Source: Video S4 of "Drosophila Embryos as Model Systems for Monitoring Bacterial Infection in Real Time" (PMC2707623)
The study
The authors inject bacteria or a purified bacterial toxin into living Drosophila embryos and film the hemocytes, which are motile, macrophage-like phagocytes, by time-lapse confocal microscopy. One toxin tested is Mcf1 (Makes Caterpillars Floppy 1), from the insect pathogen Photorhabdus.

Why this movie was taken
It tests the purified toxin alone, without bacteria. Otherwise wild-type stage 15 embryos were micro-injected at the anterior with 0.2 mg/ml Mcf1; embryos injected with heat-inactivated BSA at the same concentration were filmed separately as a control. Hemocytes express GFP-moesin (green, a reporter of the actin cytoskeleton) under the hemocyte driver srpGAL4. Single panel, one channel. General methods: 63x objective, four optical slices per time point, one time point every 120 s. The movie lasts 60 min (30 frames, so about 2 min apart). The delay between injection and the first frame is not stated for this movie. No clock or scale bar is printed in the frames.

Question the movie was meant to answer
How do the shape, actin structures and movement of hemocytes behave over time after injection of purified Mcf1?

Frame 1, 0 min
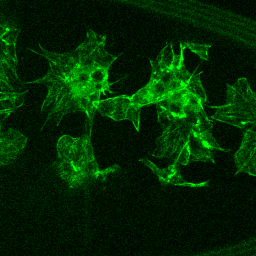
Hemocytes are the embryo's macrophages. By stage 15 they have spread through the body and crawl through the hemolymph space over neighbouring tissues, clearing apoptotic cells. Normally, Rac-driven actin polymerisation pushes out broad lamellipodia, bundled filaments stiffen them and form filopodia, and actomyosin contraction retracts the rear. GFP-moesin binds F-actin, so its signal reports where these structures lie. The toxin Mcf1 helps Photorhabdus disable its host, and in caterpillars it is known to destroy gut epithelium and hemocytes. Injecting it alone asks whether the toxin, without any bacteria, is enough to change hemocyte actin and movement.

In this first frame the hemocytes are well spread and still have an organised cytoskeleton. One star-shaped cell holds a wide lamella ribbed with fine actin bundles that run out into spikes, and other cells have smoother, rounded lamellar edges. Several hemocytes touch or overlap, joined by thin processes, and dense actin patches mark parts of the central cluster. Round, GFP-poor spaces ringed by actin-rich cytoplasm are probably phagocytic vacuoles holding engulfed corpses, though some could be nuclei. One frame cannot show whether the edges are advancing, retracting or stalled, and because the delay after injection is unknown, this may not be an untouched baseline.

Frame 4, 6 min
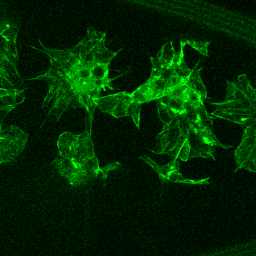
The hemocytes are holding their ground: over six minutes no cell body travels relative to its neighbours, and nearly every spike, process and contact keeps its place while the whole group slides slightly as one. That is unusually quiet for these macrophages, whose lamellae in untreated embryos, and in the study's separate BSA-injected control movie, extend and ruffle from one frame to the next. The stillness suggests that edge protrusion and rear retraction are both already depressed, so the toxin may have acted before filming began, though this movie has no pre-injection frame to prove it.

The star-shaped cell keeps its ribbed lamella and spikes, and the fan-shaped lamella below the central cluster keeps its fine, nearly parallel bundles. Its margin sharpens only in the first two minutes, together with the largest slide of the whole group, so that need not be filament rearrangement. One margin does change slowly: the flag-like tip of a process at the top of the cluster narrows by about a tenth, perhaps a weak retraction. The cells neither round up nor bleb, so simple lysis or detachment does not explain their immobility. The GFP-poor vacuole-like spaces also persist.

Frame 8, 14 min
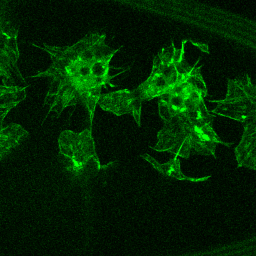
The hemocytes stay anchored, with no cell body travelling and the star-shaped cell keeping its main spikes and vacuole-like spaces, so 14 minutes without migration strengthens the case that movement is depressed. From 6 to 10 minutes almost nothing changes, apart from slight further narrowing of the flag-like tip at the top of the cluster.

Between about 10 and 14 minutes, several separate cells then change together. The cell below the star-shaped cell loses signal from its lower lamella and its side process fades, the neck joining the bridging lamella to the cluster dims abruptly, the dense patch in the cluster looks larger, and the parallel bundles of the fan-shaped lamella give way to a finer meshwork inside nearly the same outline. Simultaneous retraction, a weakening contact and unbundling in different cells would be a strange coincidence for cells that are otherwise still. The optical section through the embryo's own outline also narrows in these minutes, so a shift in imaging depth is the likelier cause and the actin itself need not have reorganised. General rounding or blebbing is still absent.

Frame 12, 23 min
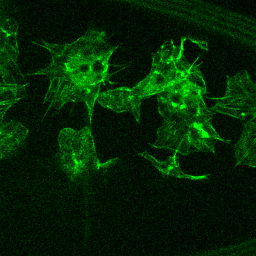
The hemocytes still do not migrate: by 23 minutes every cell body, main spike and contact sits where it was relative to its neighbours, and the small spindly cell below the cluster keeps both arms. The neck joining the bridging lamella to the cluster stays dim until about 19 minutes, and its actin signal returns by 21 minutes. Over the last few minutes the lower lamella and side process of the cell beneath the star-shaped cell also recover, and parallel bundles begin to reappear in the fan-shaped lamella while the spike crossing it dims. The section through the embryo's outline widens again at the same time, so this joint return fits a change of focal plane better than regrowth by several cells at once.

What remains is a steady picture: hemocytes that keep spread, bundled actin and adhesion but make little productive protrusion or retraction. Probably the toxin impairs the dynamics that drive movement rather than dismantling the filaments. The vacuole-like spaces persist, and no cell rounds up or blebs.

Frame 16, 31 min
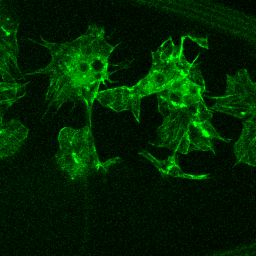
The hemocytes remain spread and stationary half an hour into filming, with no convincing extension or retraction of their margins. No cell body moves off and the main contacts hold, so adhesion persists without net migration. The pointed, actin-edged lobe at the top of the central cluster, the angular outline of the bridging lamella and the parallel bundles of the fan-shaped lamella all become clear again between 23 and 31 minutes. They closely resemble the forms these structures had in the first ten minutes, and they sharpen along with the lower lamella of the cell beneath the star-shaped cell. The cells are therefore probably coming fully back into the earlier focal plane, not building new structures.

The flag-like tip of the neighbouring process broadens over the same minutes but stays about a quarter narrower than in the first few minutes, so a small, slow retraction may have happened there. The dense actin patch beside the fan-shaped lamella looks only slightly smaller, which the same depth change could explain. The vacuole-like spaces persist, and no cell rounds up or blebs, so the actin scaffold shows no general collapse.

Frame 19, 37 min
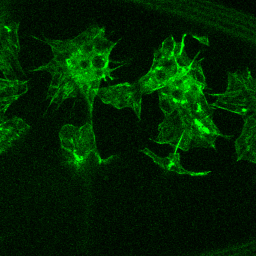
The hemocytes still hold their positions and contacts, and what looks like rapid actin remodelling is probably a different depth of the same stable cells. Between 33 and 35 minutes, several separate cells change together: the neck of the bridging lamella dims, the cell below the star-shaped cell loses its lower lamella, and the fan-shaped lamella shows meshwork instead of parallel bundles, while the spike crossing it sharpens. Nearly the same set changed around 12 to 14 minutes and then reversed. Each time the whole group also slides a little faster, so a small shift of the tissue or the focal plane fits better than synchronised retraction.

If so, bundles and meshwork coexist at different depths of the fan-shaped lamella, with the bundles perhaps on its adhesive face, and both have lasted over 20 minutes. The rounder tip of the lobe atop the cluster, the narrower flag-like process and the slightly larger dense patch change in step with the rest and need no edge activity to explain them. No cell visibly rounds up or blebs, consistent with impaired motility without loss of the actin scaffold.

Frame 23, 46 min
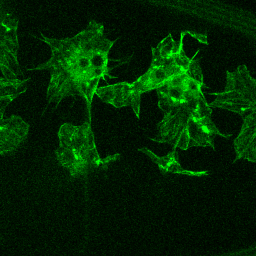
The hemocytes remain spread and anchored at 46 minutes, and the return of their earlier actin patterns shows that the scaffold underneath has changed little. Starting at 39 minutes, the neck of the bridging lamella, the lower lamella of the cell beneath the star-shaped cell and the parallel bundles of the fan-shaped lamella all reappear, while the dense patch shrinks slightly. This second joint reversal strongly favours a focal shift over synchronised regrowth. The lobe atop the cluster is pointed again, and the narrow projection at the top of the star-shaped cell, present since the first frames, is back too. Compared with 31 minutes, outlines, spikes and bundles nearly coincide.

The persistent bundles and fixed contacts suggest that stable, adhesion-linked filaments survive while the cycle of protrusion, new adhesion and rear release is suppressed. Vacuole-like spaces persist without rounding or blebbing.

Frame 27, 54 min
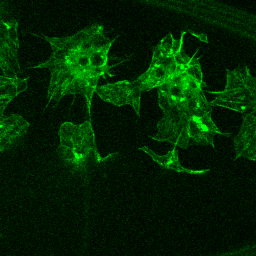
The hemocytes remain spread, anchored and stationary after 54 minutes, so the arrest of migration has lasted nearly the whole movie. From 46 to 50 minutes they barely change. Between 50 and 54 minutes the side process of the cell beneath the star-shaped cell thins, the neck of the bridging lamella dims, the flag-like tip narrows, and the parallel bundles of the fan-shaped lamella begin to give way to meshwork while the spike crossing it sharpens. This is the third appearance of the same joint pattern, so it most likely shows another depth of unchanged cells, not simultaneous retraction.

The narrow projection on the star-shaped cell fades with this shift, as it did in the earlier ones, so it is no sign of retraction either. Little convincing edge activity is left. Cell bodies and attachments persist without general rounding or blebbing, which fits suppressed protrusion and rear release on a surviving, adhesion-linked actin scaffold, with the vacuole-like spaces also retained.

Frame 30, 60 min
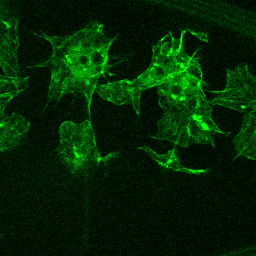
The hemocytes end the hour as they began it, spread, in contact and stationary, so migration stays arrested throughout. The alternate depth is clearest at 56 minutes. Between 58 and 60 minutes, the neck of the bridging lamella, the lower lamella of the cell beneath the star-shaped cell and the parallel bundles of the fan-shaped lamella partly reappear together, while the spike crossing it fades. This third reversal again fits a return of focal depth, and it shows the same bundles still in place.

Retained bundles, spikes and contacts argue against wholesale actin depolymerisation or detachment. Mcf1 is known to cause apoptotic blebbing (PMC10716152), but no cell rounds up or blebs here, so the arrest comes without visible death. In the study's BSA-injected control movie hemocytes crawl and reshape from frame to frame, so injection alone does not explain the arrest and Mcf1 probably causes it. In companion movies, hemocytes with blocked endocytosis crawl despite the toxin, and cells with dominant-negative or overactive Rac keep reshaping their edges. Probably internalised toxin acts through Rac-dependent signalling that couples actin assembly to adhesion turnover, although this movie tests neither step. Two-minute sampling could miss brief ruffles.

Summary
Hemocytes crawl by pushing out actin-rich lamellipodia, adhering at the front, and pulling in the rear by actomyosin contraction. At 0 min these hemocytes are fully spread, with ribbed lamellae, spikes and cell-cell contacts. Over the next 60 min none migrates: the tracked cells change position relative to one another by only a few percent of the star-shaped cell's width. The group slides slowly together by roughly a fifth of that width, a shared displacement that fits embryo or tissue movement rather than crawling. Actin appeared to reorganise around 12–14, 33–35 and 50–56 min, when bundles gave way to meshwork and the neck of the bridging lamella dimmed. Each time, separate cells changed together, the section through the embryo's own outline narrowed, and everything later reversed, so focal depth is the better explanation. At well-matched depths (31 and 46 min) bundles, spikes, contacts and outlines nearly coincide. The first minutes match these less exactly, but the star-shaped cell's footprint stays within about 2%. The GFP-poor, vacuole-like spaces also persist, and no cell rounds up or blebs. The system therefore looks like an adherent actin scaffold that survives while the protrusion-retraction cycle is suppressed, probably through disturbed Rac or related signalling, which this movie does not test.

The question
The movie answers most of it. It shows clearly that the hemocytes stay spread, retain actin bundles and spikes, and do not migrate. Edge activity is very low: the clearest slow change is the flag-like tip at the top of the cluster, which narrows by about a quarter between the first minutes and 25–31 min and then holds, and even this could include some depth drift. Focal shifts and two-minute sampling could hide small ruffles. Movement is already low in the first interval, so the movie does not capture the onset of any arrest. In the separate BSA-injected control, hemocytes crawl apart and extend large lamellae, losing most of their starting pattern within about five frames, while the pattern here barely changes. At half the dose (0.1 mg/ml) the companion movie is intermediate, with cells in place but some edges and actin patches changing. Mcf1 is therefore the likely cause, with the limit that each condition was judged from one embryo.

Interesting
First, touching hemocytes stay joined by thin processes for the whole hour. In untreated embryos, colliding hemocytes normally begin to move apart within about four minutes of lamellar contact, once microtubules align and actomyosin tension builds (PMC4398973), so separation may be blocked. The persistence is clear, the cause uncertain. Labelling microtubules and timing contacts in Mcf1 and BSA embryos would test it.

Second, the fan-shaped lamella seems to hold parallel bundles at one depth and meshwork at another. Stable, adhesion-anchored bundles could help explain the immobility. I am moderately confident about the layering, because the pattern recurs three times with a change in the embryo's section. Full z-stacks with an adhesion marker such as talin, plus photobleaching of labelled actin, would map it and measure filament turnover.

Third, the large vacuole-like spaces in the star-shaped cell barely change in size or arrangement. If they are phagosomes, corpse processing may have stalled along with motility. Confidence is low, since some may be nuclei and digestion can be slow. Nuclear, apoptotic and lysosomal markers, compared with BSA controls, would decide.

